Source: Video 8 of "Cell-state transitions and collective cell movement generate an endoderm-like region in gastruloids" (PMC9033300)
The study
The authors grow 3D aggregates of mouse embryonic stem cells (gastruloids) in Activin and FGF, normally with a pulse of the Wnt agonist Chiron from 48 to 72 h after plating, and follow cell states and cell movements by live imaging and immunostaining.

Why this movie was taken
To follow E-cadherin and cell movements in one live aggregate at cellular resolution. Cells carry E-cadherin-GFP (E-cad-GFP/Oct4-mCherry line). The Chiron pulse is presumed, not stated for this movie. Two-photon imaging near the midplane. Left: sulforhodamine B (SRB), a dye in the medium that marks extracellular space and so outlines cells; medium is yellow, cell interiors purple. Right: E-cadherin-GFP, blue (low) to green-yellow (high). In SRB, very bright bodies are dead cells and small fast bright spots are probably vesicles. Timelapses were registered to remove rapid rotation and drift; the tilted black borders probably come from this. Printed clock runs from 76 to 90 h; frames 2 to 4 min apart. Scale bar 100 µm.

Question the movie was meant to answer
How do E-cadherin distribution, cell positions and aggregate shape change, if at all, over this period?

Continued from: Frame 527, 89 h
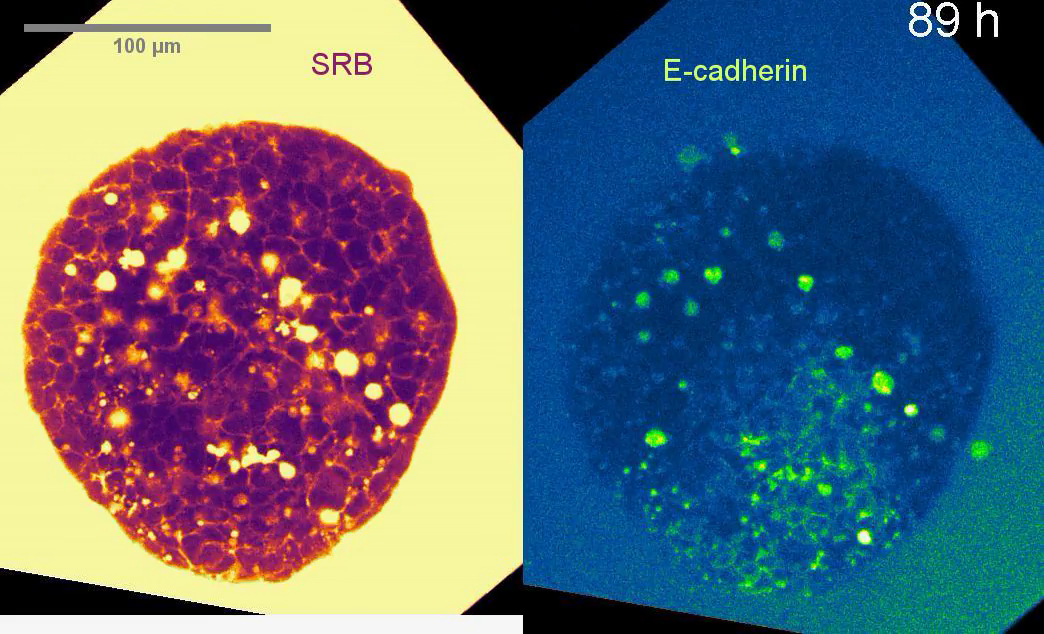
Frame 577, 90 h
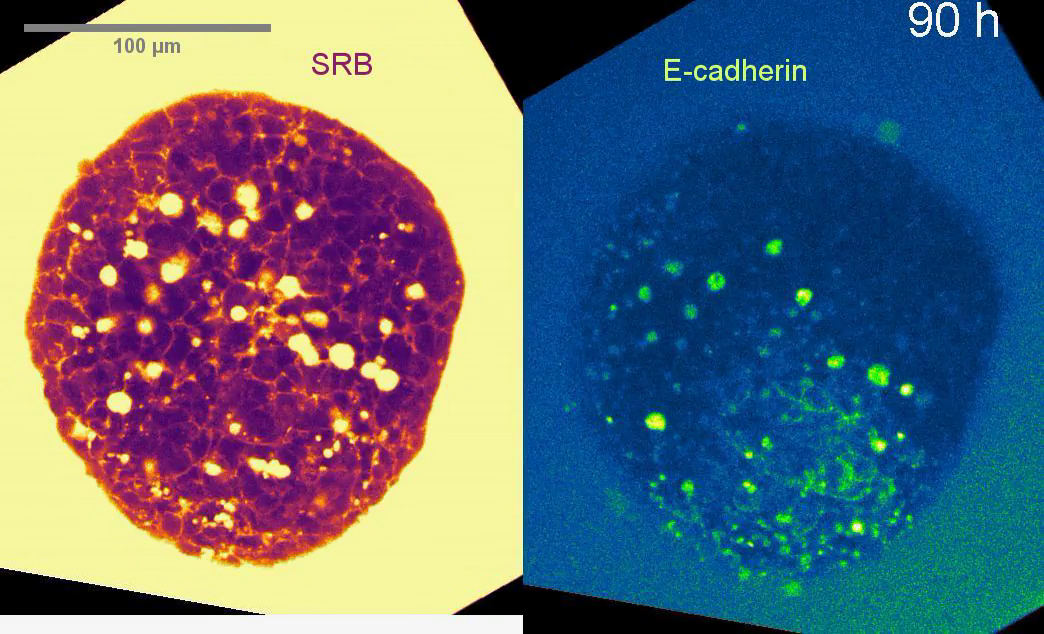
The interior continues to flow toward the E-cadherin pole at about 3 µm/h and the flanks move back at about 4 to 8 µm/h. Several dead bodies in the low-E-cadherin tissue and the interior travel about 10 to 14 µm toward that pole, so they are carried inward with the tissue. 

The E-cadherin-positive cells stay joined and biased to that pole, but their junctional signal weakens slightly. Bright outlines run to the margin until about mid-interval. By 90 h finer contacts remain inside, while near the margin compact spots replace many outlines. Several dead bodies stay bright, so general dimming is unlikely. Junction remodelling, internalised E-cadherin or a local change of depth could contribute, and some spots match SRB-bright bodies and are probably debris.

The fragments beside the large dead cell cluster tightly, then give way to fewer round bodies with dye-filled gaps between them, perhaps through engulfment or compaction.

The surface stays fairly smooth. The aggregate, now about 180 µm across, is roughly 10% longer than wide, and its long axis runs along the flow toward the E-cadherin pole: a first hint of elongation. Over 14 h, cells have gone from loosely separate E-cadherin patches to one pole-biased domain. Adhesive sorting and directed tissue flow could both contribute.

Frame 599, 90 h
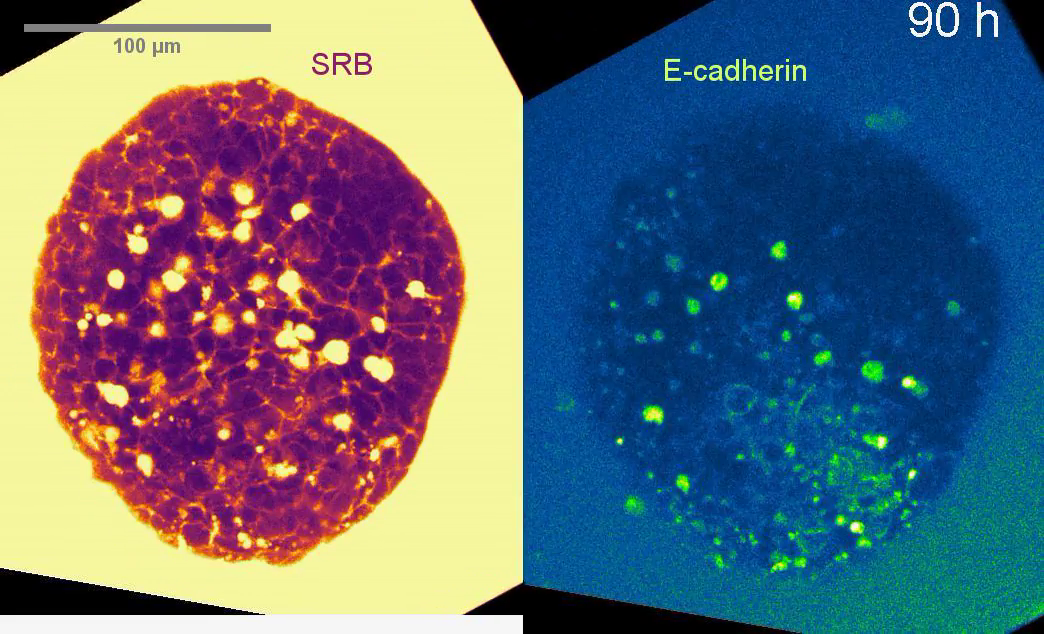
The E-cadherin-positive cells stay joined at one pole, but their contacts now concentrate on one flank of that pole. Fine outlines across the inner domain fade, and those remaining are densest toward that flank's margin, with many compact spots among them. Interior cells are still moving toward this pole, at about 3 µm/h, and many deep dead bodies shift a few micrometres with them, while flank cells move back, now faster on the flank away from the remaining contacts. The movement is smooth and the bodies keep their order, so junction remodelling or cells shifting depth within the flow is likelier than wholesale tilting. Late on, a rounded, E-cadherin-rimmed cell appears at the inner edge, perhaps rounding for mitosis, though no division follows.

A body near the opposite flank is SRB-bright throughout but gains GFP-channel signal only late. This supports treating such signal as dead-cell fluorescence rather than junctional E-cadherin. The central dead-cell mass resolves into several round bodies, probably through fragmentation or shifting in depth.

Marginal cells open small notches at the E-cadherin pole and raise a slight point opposite. The aggregate is only about 10% longer than wide, so polarised E-cadherin and hours of directed flow have so far brought little elongation.

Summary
Mouse embryonic stem cells in this gastruloid adhere partly through E-cadherin. After the presumed Wnt pulse, some cells keep it high, while others are low but still packed. At 76 h the aggregate is nearly round, about 150 µm across, with a large interior E-cadherin patch and a smaller one nearer the opposite margin. Until about 82 h the patches join and part in this plane, and outlines become sparse in one half. From about 84 h the tissue flows collectively: relative to the whole, interior cells move toward the E-cadherin pole at about 3 to 5 µm/h while cells on both flanks move back at about 4 to 8 µm/h. A weaker bout occurs near 80 h. Dead bodies are carried inward from the low pole. The positive domain loosens around 85 to 88 h, rejoins by 89 h and stays biased to one pole, facing a low-E-cadherin half. Its outlines become finer or punctate. The surface repeatedly bulges and smooths. By 90 h the section is about 180 µm across and slightly longer along the flow axis.

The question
The movie answers it largely. E-cadherin distribution changes from two patches spanning the interior (76 and 79 h) to a broad off-centre domain (84 h), then a pole-biased one (88 and 90 h). Cell positions change through directed, recirculating flow as well as neighbour exchange. Centre and flanks move oppositely, which rotation or drift of the whole cannot produce. Opposite flows also accompany formation of a T-positive pole in other gastruloids (PMC11607688). In simpler aggregates, sorting alone places the more adhesive cells centrally (PMC3925315), so an off-centre pole suggests flow contributes here. One plane still cannot apportion flow, changed expression and movement in depth. Shape changes little: length over width is about 1.03 at 76 h, stays near 1.05 until about 88 h and reaches 1.10 to 1.12 at 90 h. Polarisation and flow therefore precede clear elongation, though neither is shown to cause it.

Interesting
1. Dead bodies lie about 14 µm below the surface at 76 h (median) and about 40 µm at 90 h, and from about 86 h many lie deep in the low-E-cadherin half. Some followed for hours move inward, one about 30 µm closer to the centre in over 9 h, so flow carries at least part of them. Others may die in place. Confidence is high for the shift, moderate to high for transport. Volumetric tracking with a caspase reporter would give the proportions.

2. E-cadherin contacts change from continuous outlines to fine or punctate signal. Overall outline signal falls mostly before about 82 h, chiefly in the half that becomes low, and then holds. Internalisation or junction remodelling could precede E-cadherin loss, but debris and bleaching contribute uncertainty. Confidence is low to moderate. Endosome markers, surface-E-cadherin staining and endocytosis inhibitors would test this.

3. Counterflow becomes steady hours before elongation starts. What drives it is not visible: surface tension differences between high and low tissue, or active crawling of low cells along the flanks, are both possible. Confidence is high for the flow, low for the driver. Laser ablation, myosin inhibition and mosaic E-cadherin knockdown with flow mapping in 3D would test it.

